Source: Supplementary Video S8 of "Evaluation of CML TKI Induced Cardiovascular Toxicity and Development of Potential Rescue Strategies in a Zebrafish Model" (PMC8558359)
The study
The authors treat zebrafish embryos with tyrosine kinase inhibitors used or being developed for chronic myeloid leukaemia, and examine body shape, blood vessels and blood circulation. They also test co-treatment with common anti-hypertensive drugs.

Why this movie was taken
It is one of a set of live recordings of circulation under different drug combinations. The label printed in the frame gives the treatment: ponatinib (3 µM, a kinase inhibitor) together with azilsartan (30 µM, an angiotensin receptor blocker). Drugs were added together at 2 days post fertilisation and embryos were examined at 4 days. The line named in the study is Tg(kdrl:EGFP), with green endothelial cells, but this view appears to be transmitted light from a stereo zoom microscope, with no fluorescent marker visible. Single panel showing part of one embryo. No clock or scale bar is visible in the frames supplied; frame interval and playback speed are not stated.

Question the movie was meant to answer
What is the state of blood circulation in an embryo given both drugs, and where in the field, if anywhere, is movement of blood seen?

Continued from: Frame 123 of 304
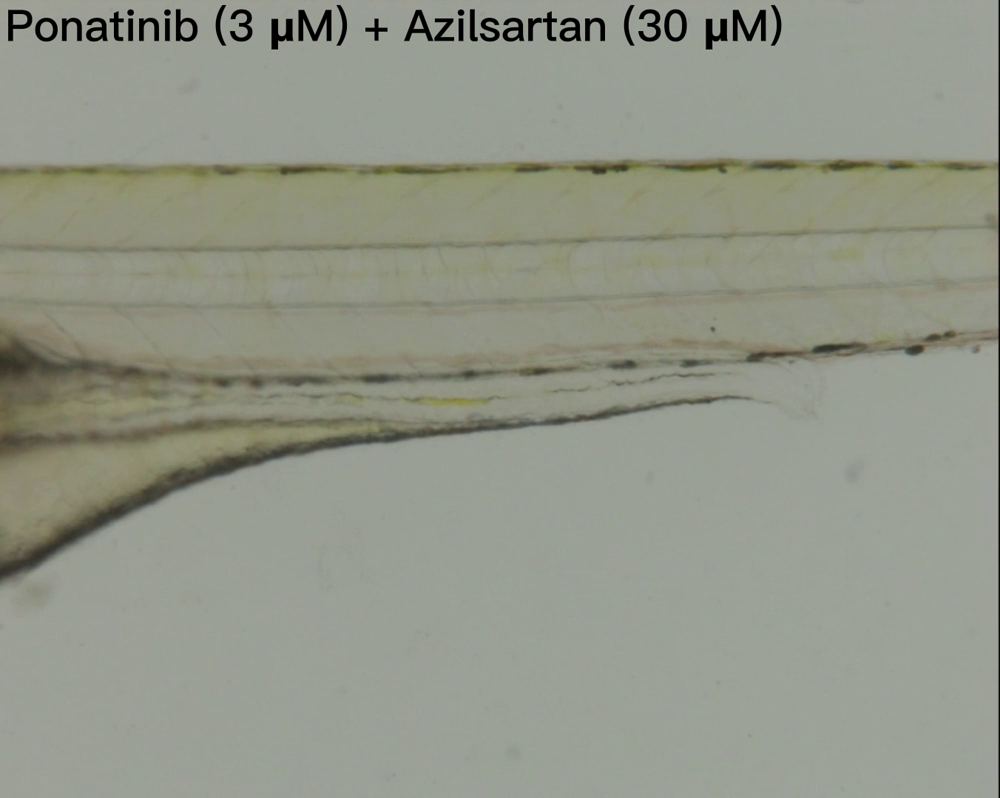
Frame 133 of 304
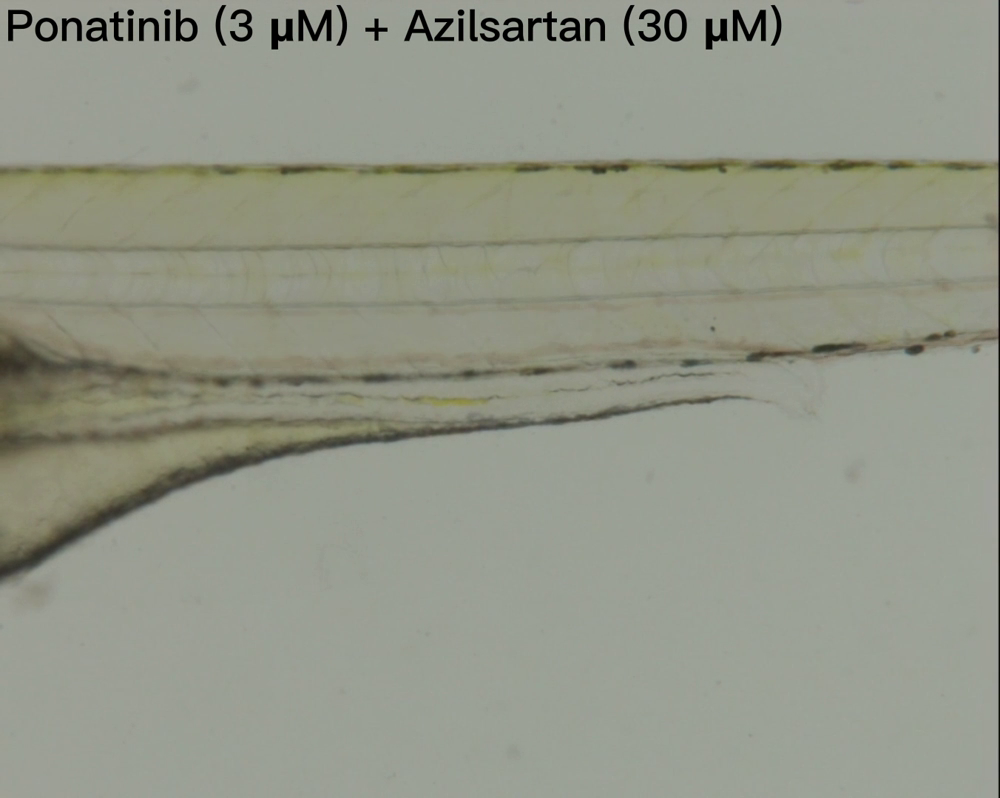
The aorta delivers the end of a pulse: its erythrocytes advance fast in the first image and then slow by about two thirds, moving some two thirds of a muscle block tailward overall. The fainter tint along the mid-trunk is the plasma-rich stretch described earlier, now nearer the tail, so its displacement measures flow instead of loss of cells. The vein moves half to two thirds of a block headward without a comparable slowing.

A small pigmented streak in or over the mid-gut, perhaps bile-stained contents or a pigment cell, keeps its place. Farther forward, beside the yolk, an oblique fold begins to appear across the mid-gut, and the hindgut lumen near the vent stays arched. These slow changes suggest tone or a weak contraction of the gut wall without movement of visible contents.

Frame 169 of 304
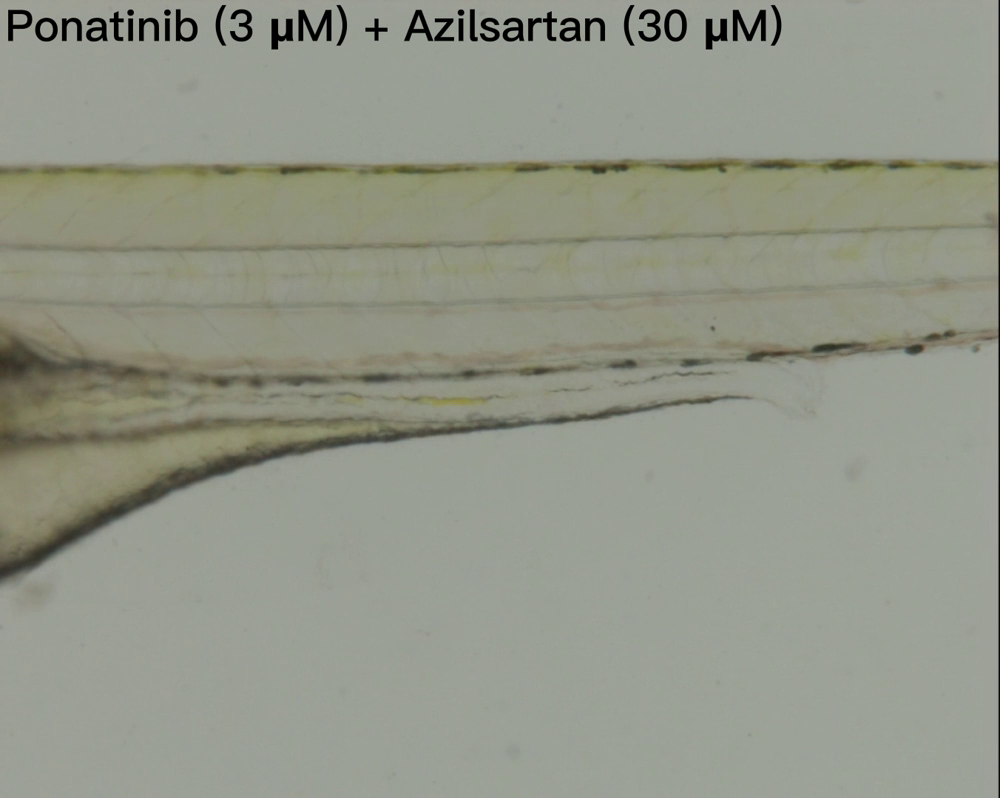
The heart sustains the circuit through this longer stretch. Venous erythrocyte groups travel about two muscle blocks headward, and aortic blood travels more than two blocks tailward in alternating fast and slow steps. Surges recur about every 15 frames, so these 36 frames span roughly two beats. The plasma-rich stretch in the aorta continues toward the tail past the level of the vent, completing a long, one-way journey.

The clumps in the vein soften and sharpen as they pass, but they keep advancing headward, so they are not fixed aggregates of stalled cells. Beyond the vent, dark material also rises along a segmental vessel from the aorta toward the back, showing arterial supply to the tail muscle. The oblique mid-gut fold beside the yolk deepens, which supports a slow contraction of the gut wall there.

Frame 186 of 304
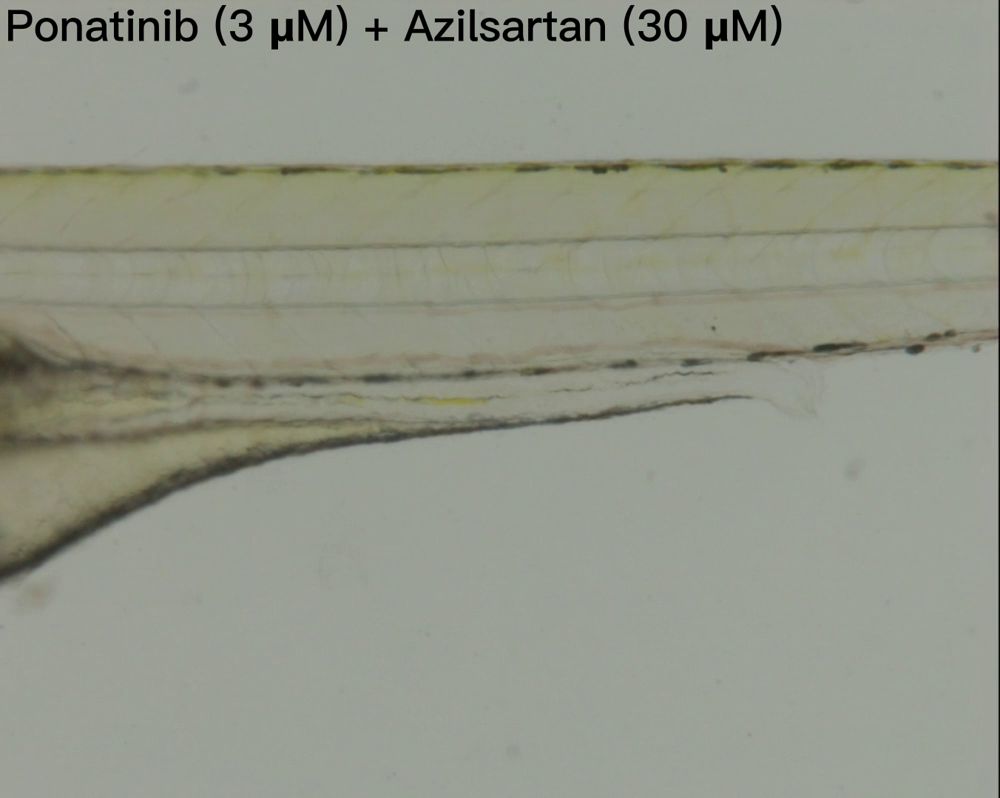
Two arterial surges frame this interval: aortic erythrocytes move fast near frame 170, slow, and move fast again near frames 183 to 186, about 15 frames later. They gain roughly one and a half muscle blocks tailward in all. The steadiness of this spacing argues for a regular heartbeat and against severe rhythm disturbance during the recording, although the heart itself is out of view.

Venous blood moves about one block headward, and a broad pale, plasma-rich gap travels with it into the region beside the yolk. The smoother look of the mid-trunk vein is partly this change of cargo, with image softening added. Flow is faster in the vein beside the yolk than near the vent, which fits extra blood joining from segmental vessels along the way, or a narrower lumen. The oblique mid-gut fold persists.

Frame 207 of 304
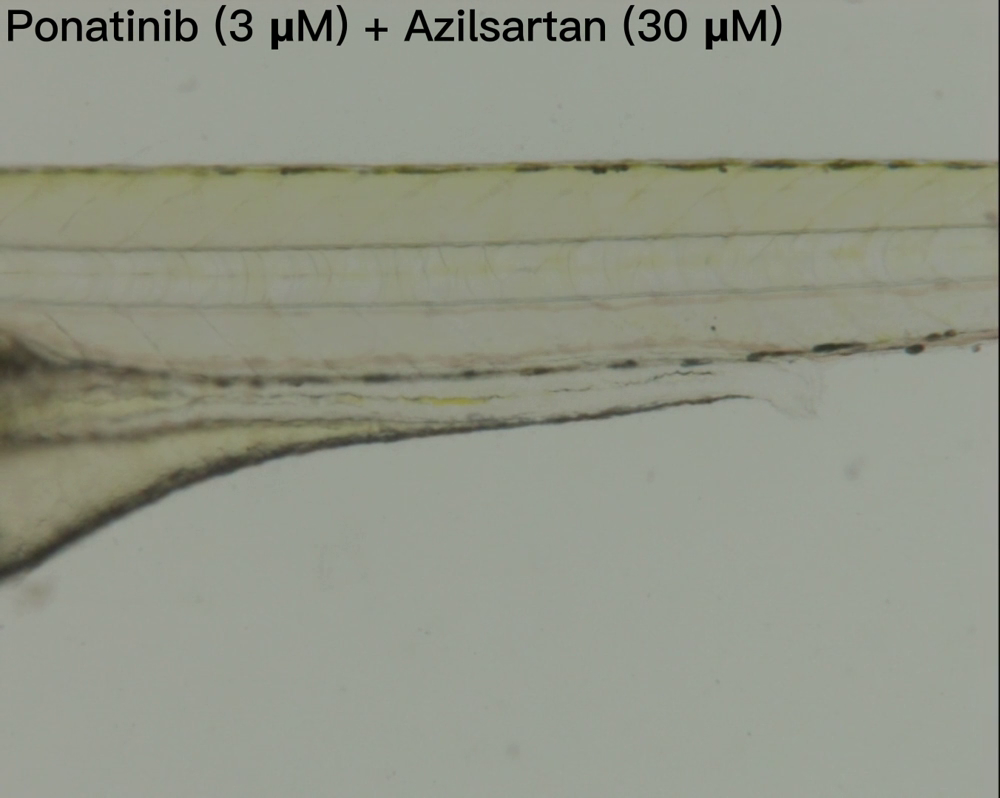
The circulation keeps its direction and pace: venous erythrocytes move a little over one muscle block headward, and aortic erythrocytes a similar distance tailward in pulsed steps. The pale gap beside the yolk moves on toward the heart with the stream. A new paler, more broken stretch appears near the vent, where plasma with fewer cells is arriving from the tail.

These gaps between cell groups are circulating, unlike the fixed clumps and clear plasma that would suggest settled or clotted blood. Uneven loading probably arises where blood from the tail and single-file segmental vessels merges into the vein. The mid-gut fold beside the yolk remains strong and the hindgut lumen before the vent is arched higher, while the pigmented streak stays put. The gut wall is thus changing shape slowly without carrying that streak along.

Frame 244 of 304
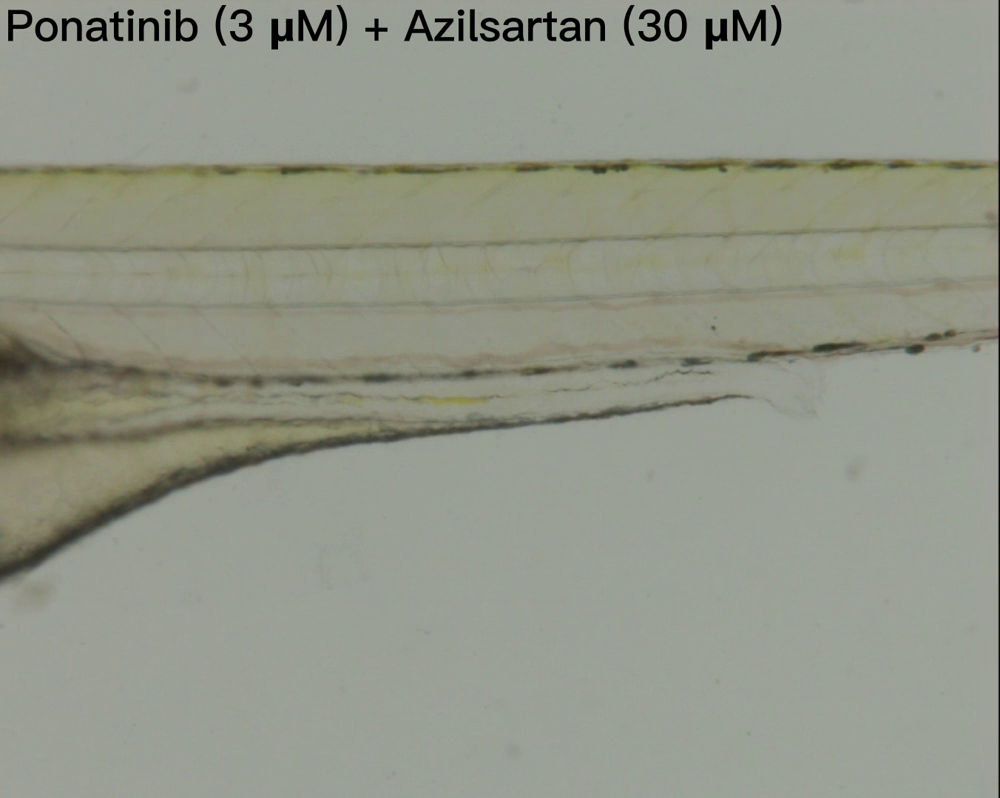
The vein carries its blood about two muscle blocks headward in these 37 frames, and the pale stretch near the vent moves off with it. Erythrocyte-rich blood follows from the tail, so the vein there looks more continuous again; the refilling is flow. The aorta carries its cells a similar distance tailward, with a pronounced surge near frames 227 to 229.

The segmental vessels show brief traffic as well. Around frames 212 to 223 dark material descends into the vein through the branch about three blocks ahead of the vent, and near frame 239 a single dark cell appears between aorta and vein in the branch about four blocks ahead. Such sparse crossings imply that these branches are patent but carry little blood. Beside the yolk the mid-gut fold begins to flatten, while the hindgut lumen near the vent remains lifted.

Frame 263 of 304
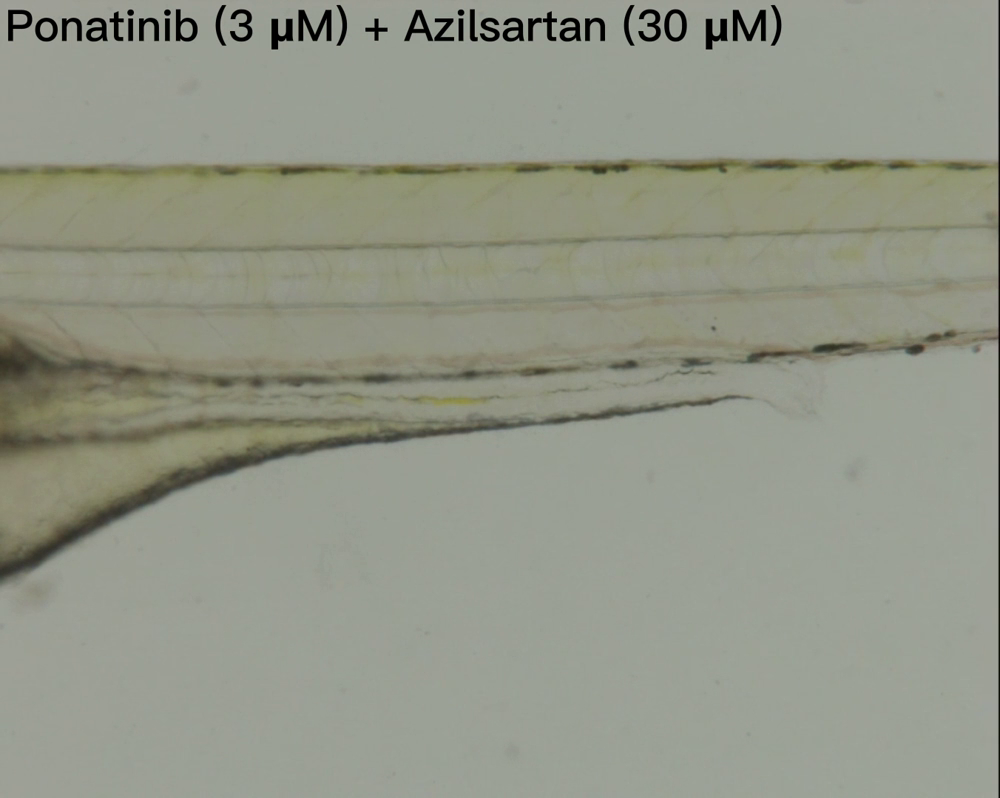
Venous erythrocytes move a little over one muscle block headward over these 19 frames, slightly faster than early in the recording. Another pale, plasma-rich gap sets out from the vent region and moves toward the head. Aortic cells surge at the start, slow almost to a halt near frames 255 to 258, and speed up again, so the artery is strongly pulsatile and its flow nearly stops between beats.

The small rise in the vein's upper edge before the vent stays in place while cells stream through it, so it is a fixed bend or widening of the vessel wall. The vein is neither distending nor collapsing, which fits balanced inflow and outflow. The hindgut lumen just before the vent is at its most arched, pressed up toward the pigment cells, as if the gut wall were holding a slow contraction.

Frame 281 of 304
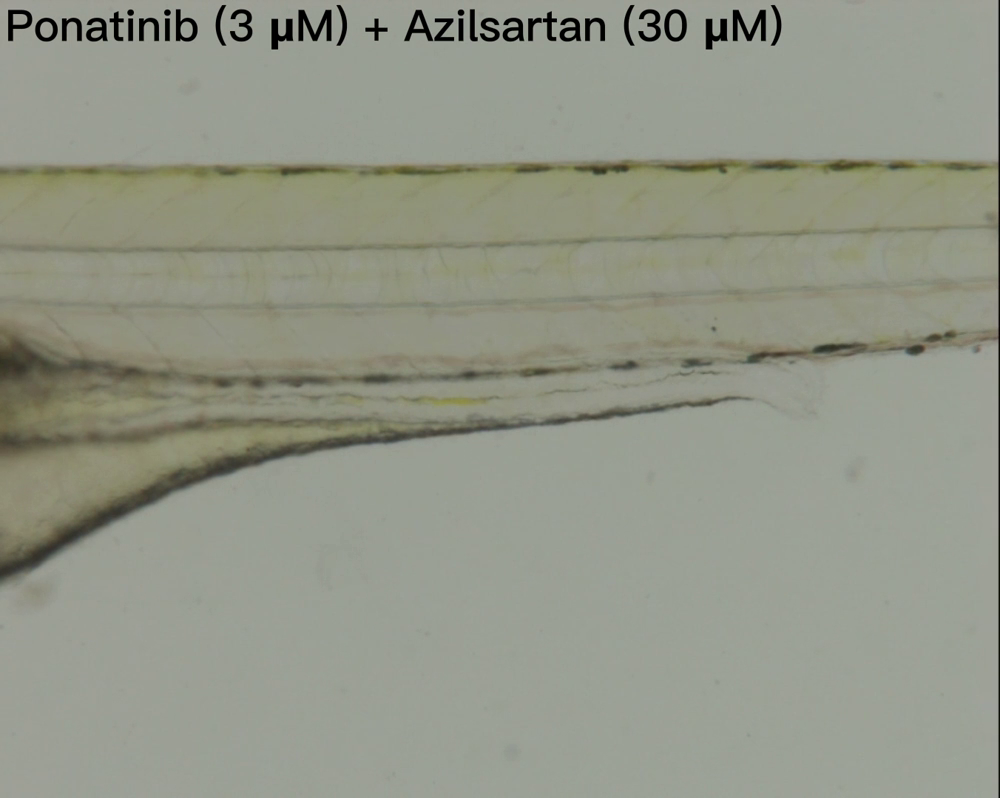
The heart keeps both limbs moving: aortic erythrocytes advance nearly one and a half muscle blocks tailward, with their largest surge near frame 276, and venous groups move about one block headward. The more broken mid-trunk vein is a train of pale gaps and darker groups in transit, including the gap that left the vent region earlier. The fading and return of tint beneath the notochord likewise follows cell-poor and cell-rich stretches along the aorta.

The whole embryo settles by a very small amount near frame 270, too little to mimic flow in opposite directions. The mid-gut fold beside the yolk has relaxed. The hindgut lumen before the vent is still arched and its line ends short of the opening, so its contents are not yet seen to connect with the outside.

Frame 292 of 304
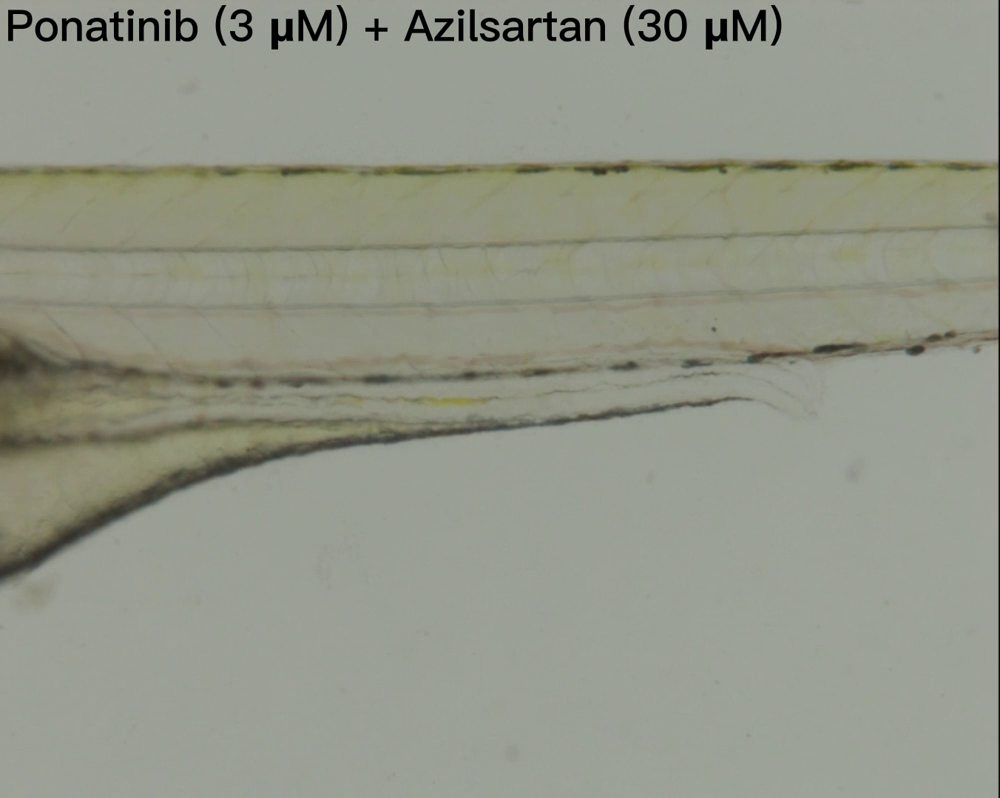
The hindgut changes abruptly compared with its earlier slow drift. Between about frames 284 and 289 its arched, dark lumen line flattens and fine, paler lines extend from it to the vent, so the last part of the gut probably relaxes or opens as a contraction reaches the outlet. In chick embryos, hindgut waves trigger contraction of the outlet when they arrive (PMC10245550). A similar coupling is possible here, although no expelled material is seen.

Blood flow is not disturbed by this event. Venous erythrocytes move rather more than half a muscle block headward at the usual pace, and aortic cells move nearly a block tailward, surging near frames 289 to 292 on the established beat. The mid-trunk vein evens out because one gap has moved on and denser blood has followed.

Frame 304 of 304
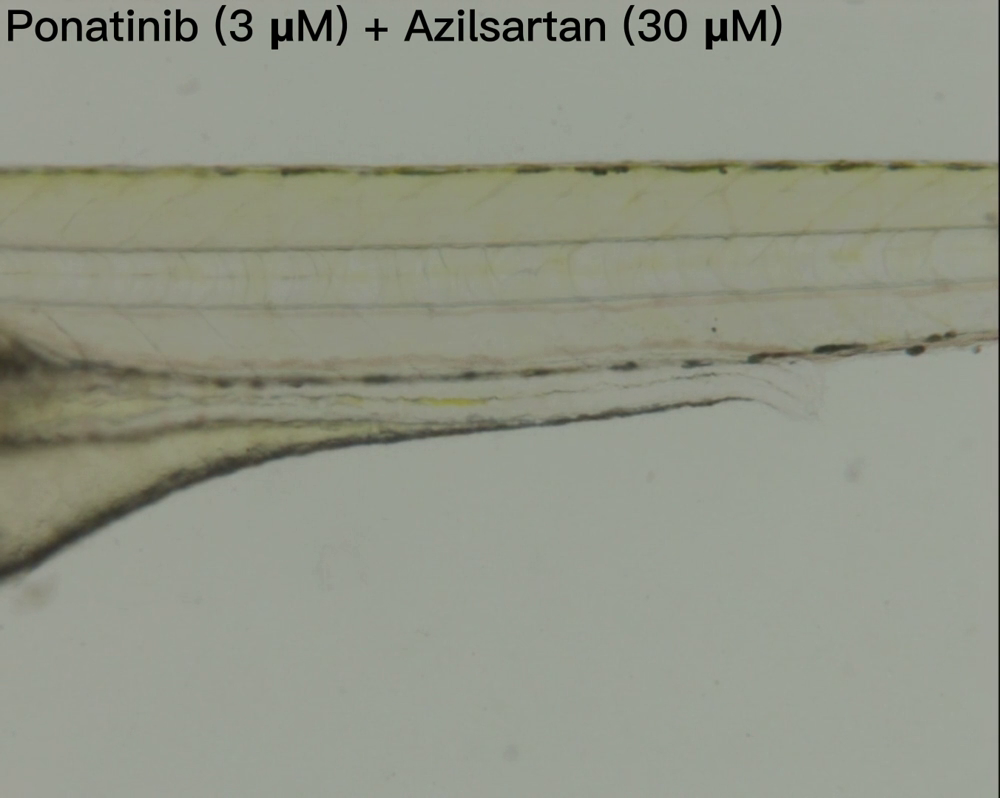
The embryo ends the recording with blood still circulating. Venous erythrocytes move another half to two thirds of a muscle block headward, and aortic cells move tailward in the slow phase after a surge. The hindgut keeps its new form, with fine lines reaching the vent, so the change was not a flicker.

Across the whole movie, then, the circuit is open: aortic flow tailward in regular pulses about 15 frames apart, smoother venous flow headward, and sparse cells crossing segmental vessels. The flow is slow, however. In the study's companion recording of a vehicle-treated embryo, venous cells cover three to four times the distance per frame, if playback is matched. Ponatinib could slow flow by weakening the heart or narrowing vessels, and azilsartan could contribute by lowering pressure. Imaging the heart and measuring several embryos under each drug alone would separate these.

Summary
Blood circulates through this trunk from the first frames to the last. Erythrocyte groups and plasma-rich gaps travel headward through the posterior cardinal vein at about one muscle block every 17 to 22 frames, and fainter groups travel tailward through the dorsal aorta beneath the notochord. The aortic cells surge and slow about every 15 frames, and the vein shows the same rhythm as a much weaker ripple, so the heart, though out of view, is beating regularly and its pulse is damped before the blood returns. Single erythrocytes also cross some segmental vessels: one descends into the vein over frames 1 to 47, and others appear near frames 118 and 239. The patchiness of the vein is mostly this moving cargo. The muscle blocks and notochord stay intact. The gut changes slowly: a mid-gut fold beside the yolk forms and relaxes, and the hindgut arches before opening toward the vent near frames 284 to 289. Real timing is unknown because no frame interval is given, and new images arrive only every two or three frames.

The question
The movie answers it: with ponatinib plus azilsartan, blood moves in the aorta, in the vein, and sparsely in segmental vessels, with no lasting stop. It is slow. In the companion vehicle-treated embryo, venous blood moves three to four times farther per frame, assuming equal playback and magnification. In the companion ponatinib-only embryo, I found no moving blood pattern along the axial vessels, though little haemoglobin tint is visible there to follow. A ponatinib plus valsartan embryo also shows flow. In other larvae, ponatinib slowed aortic flow in a dose-dependent way and stopped it at higher dose (PMC9570146). The set is therefore consistent with azilsartan partly preserving circulation, but each recording shows one embryo, so variation between animals is not excluded.

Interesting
First, venous blood moves faster beside the yolk than near the vent, while aortic blood slows toward the tail. Segmental vessels taking blood from the aorta and returning it to the vein would produce this, and so would a change in vessel width. I am confident of the speeds in the vein, less so in the aorta; measuring vessel diameter in the endothelial reporter line would test it.

Second, the hindgut arches over most of the recording and then, within a few frames, shows lines reaching the vent. It looks like a slow contraction ending in opening of the outlet. I am fairly sure of the shape change, less of its cause; a longer recording with a dyed gut lumen, with and without each drug, would test it.

Third, traffic in the segmental vessels is sparse, with single cells separated by long empty periods, while the main vessels stay filled. Narrowing of fine vessels by ponatinib could explain this, as could low driving pressure or poor visibility of single cells. Confidence is low; counting cells per vessel in matched controls would test it.

